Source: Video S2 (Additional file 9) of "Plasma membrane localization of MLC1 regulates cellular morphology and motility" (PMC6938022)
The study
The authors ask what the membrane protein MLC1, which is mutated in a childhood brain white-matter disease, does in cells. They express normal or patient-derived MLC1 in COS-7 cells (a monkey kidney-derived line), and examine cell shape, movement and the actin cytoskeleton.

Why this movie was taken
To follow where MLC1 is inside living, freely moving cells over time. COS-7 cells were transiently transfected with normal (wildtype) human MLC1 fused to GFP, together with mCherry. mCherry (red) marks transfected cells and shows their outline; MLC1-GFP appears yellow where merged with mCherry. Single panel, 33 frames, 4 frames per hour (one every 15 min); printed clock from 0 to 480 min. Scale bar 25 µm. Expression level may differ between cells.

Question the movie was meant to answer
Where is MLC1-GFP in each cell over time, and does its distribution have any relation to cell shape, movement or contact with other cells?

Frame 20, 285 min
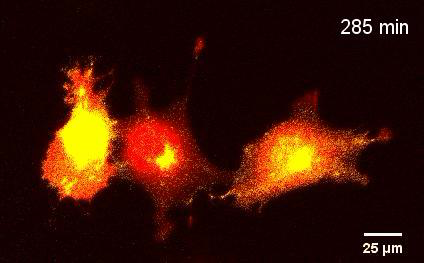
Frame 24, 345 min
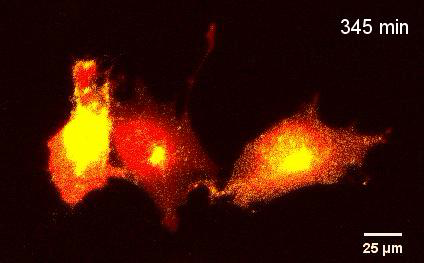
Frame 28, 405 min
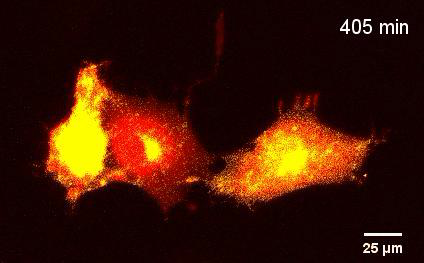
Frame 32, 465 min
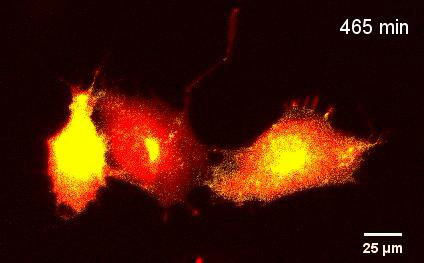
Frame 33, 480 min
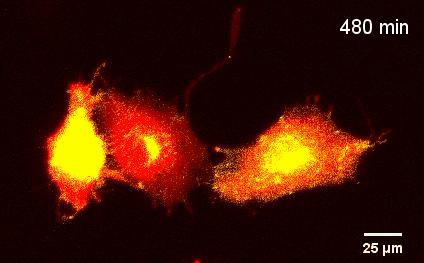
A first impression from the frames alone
The two ends of the high expresser seem to fill and fray in antiphase, in repeated rounds. Seen: with the lobe frayed at 285 min, the base is smooth and full. At 300-315 min the lobe refills while the base becomes ragged. At 345-360 min the lobe narrows and frays while the base is full again. At 375-390 min the base contracts to spikes while the lobe fills in. At 450-465 min the lobe is tapered while the base is a smooth wedge. At 480 min the base breaks into spikes while the lobe tip holds mCherry. Base collapses begin between 285-300, 360-375 and 465-480 min, so about 75-105 min apart. The notes treat these as separate reversals. Inference: the ends may compete for cytoplasm, membrane or actin regulators, with contraction at one end pushing content to the other. Known from other cells: competing protrusions and contractile feedback can produce shape oscillations. Only about three rounds are seen in one cell, and 405-420 min fits less well because both ends are small.

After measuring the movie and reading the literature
One cell's two ends swell and shrink alternately
In one bright cell the top lobe tended to grow when the bottom shrank, clearly in two of three claimed rounds, but the fraying did not clearly alternate, no rhythm was shown, and two other cells tested the same way did not do it.

Said first: the tests that would establish a cause (faster imaging, unsaturated data, inhibitors, matched cells without MLC1) cannot be run here, and one test that could be run, removing the best whole-outline shift, came out against a strong antiphase (r = -0.25, p = 0.36).

The cell brightest in MLC1-GFP has a lobe at the top and a broad base. The first reader thought the two ends fill and fray by turns. For area this is partly true. From 285 to 315 min the lobe grows from 554 to 839 µm2 while the base falls from 726 to 540; from 405 to 465 min the lobe shrinks from 642 to 256 while the base grows from 447 to 846. The middle round fails: the base collapses at 375-405 min and the lobe hardly answers. So 2 of 3 rounds hold, in 1 of 3 cells tested with fixed regions.

Step-to-step area changes after frame 17 are anticorrelated (r = -0.78), across thresholds, in both channels and without the neighbour's side. But only 11 of 16 steps go in opposite directions, raw areas over the whole movie are not significantly anticorrelated, tip-anchored widths show little, and left and right parts of the same cell also trade area. Fraying does not clearly alternate (p = 0.24 or 0.09). Base minima lie 90 min apart, yet no rhythm exceeds a simple noisy process (p = 0.20).

A cell that merely slides past fixed lines would give the same sign: a synthetic slide gave -0.97. Stage drift matters in frames 13-16 but is small later. Measured from the cell's own core the antiphase stays (-0.75), and the core moves much less than a slide would need. I therefore favour an outline that shuttles around a lagging core, one end extending as the other withdraws: ordinary front/rear switching. That step is inference.

Competition for cytoplasm, membrane or regulators is untested: the red channel is clipped, area is not volume, and nothing reports tension or myosin. A role for MLC1 is also untested; the MLC1-GFP cell of Video S1B does not show the behaviour, and the GFP and mutant cells travel too much for the same test.

The paper does not report it. Fig 4f skips the relevant times and outlines another cell. Alternating ends are known in confined cells, and coupling of opposite ends has a mechanochemical account. What remains is a single, partial case of a known kind.

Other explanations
(1) Simple whole-cell movement, stage drift or choice of line (about 0.20). For: synthetic pure translation gives r = -0.97; rigid-shift correction removes the effect; core moves the same way at several steps; drift in frames 13-16. Against: core-referenced r = -0.75 and little stage drift after frame 17.
(2) Chance alignment of independent edge changes, or crowding by the arriving middle cell (about 0.12). For: one cell, 16 steps, window chosen by eye, 11 of 16 opposite steps. Against: surrogate p values; antiphase remains without neighbour-side columns.
(3) Competition for cytoplasm, membrane or actin regulators, or contraction pushing content across (about 0.10 as a distinct cause). For: ends trade area while total changes smoothly. Against: failed middle round. Untested: mCherry is clipped, projected area is not volume, no myosin, actin or tension readout, no inhibitor.
(4) True 90-min oscillator (below 0.05): p = 0.20.
(5) MLC1 as the cause: untested; no matched cell without MLC1, and the S1B MLC1-GFP cell does not show it.

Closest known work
PMC7153896 (opened), nearest: MDA-MB-231 cells on microlanes reverse quasi-periodically, losing a lamellipodium at one end before forming one at the other; it also says mesenchymal cells more generally show competing lamellipodia. Same: alternating ends. Differs: confined cells that truly migrate. Left as new: only that one unconfined MLC1-expressing COS-7 cell shows partial area antiphase.
PMC13279283 (opened): optogenetic protrusion activates Rho at the opposite side through membrane tension, and contraction activates Rac distally. Same: opposite-end coupling. Differs: neutrophil-like cells, direct activity readouts.
PMC3914813 (opened): model of transient lamellipodia; local edge cycles, no trade between ends in the passages read.
PMC7380942 and PMC4900667: abstracts only, Rho/Rac waves and membrane tension limiting actin assembly.

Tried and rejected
Fixed, body-centred and core-centred lines; five thresholds; green channel; neighbour-side exclusion; tip-anchored widths; concavity; partial regression; rigid-shift residuals; autocorrelation against a random process. Controls: synthetic translation gives raw r = -0.97 and zero residual; synthetic antiphase widening and narrowing without translation keeps r = -1, so the correction does not erase that kind of antiphase. Whether it erases antiphase made of extension at one end and withdrawal at the other was not simulated; I infer that it can. Mean lobe and base brightness were listed but not correlated, because the channel is clipped. Moving-centre tests of other cells were set aside: for the right-hand cell they disagree with fixed ends. A regular 90-min rhythm was rejected as unproven.

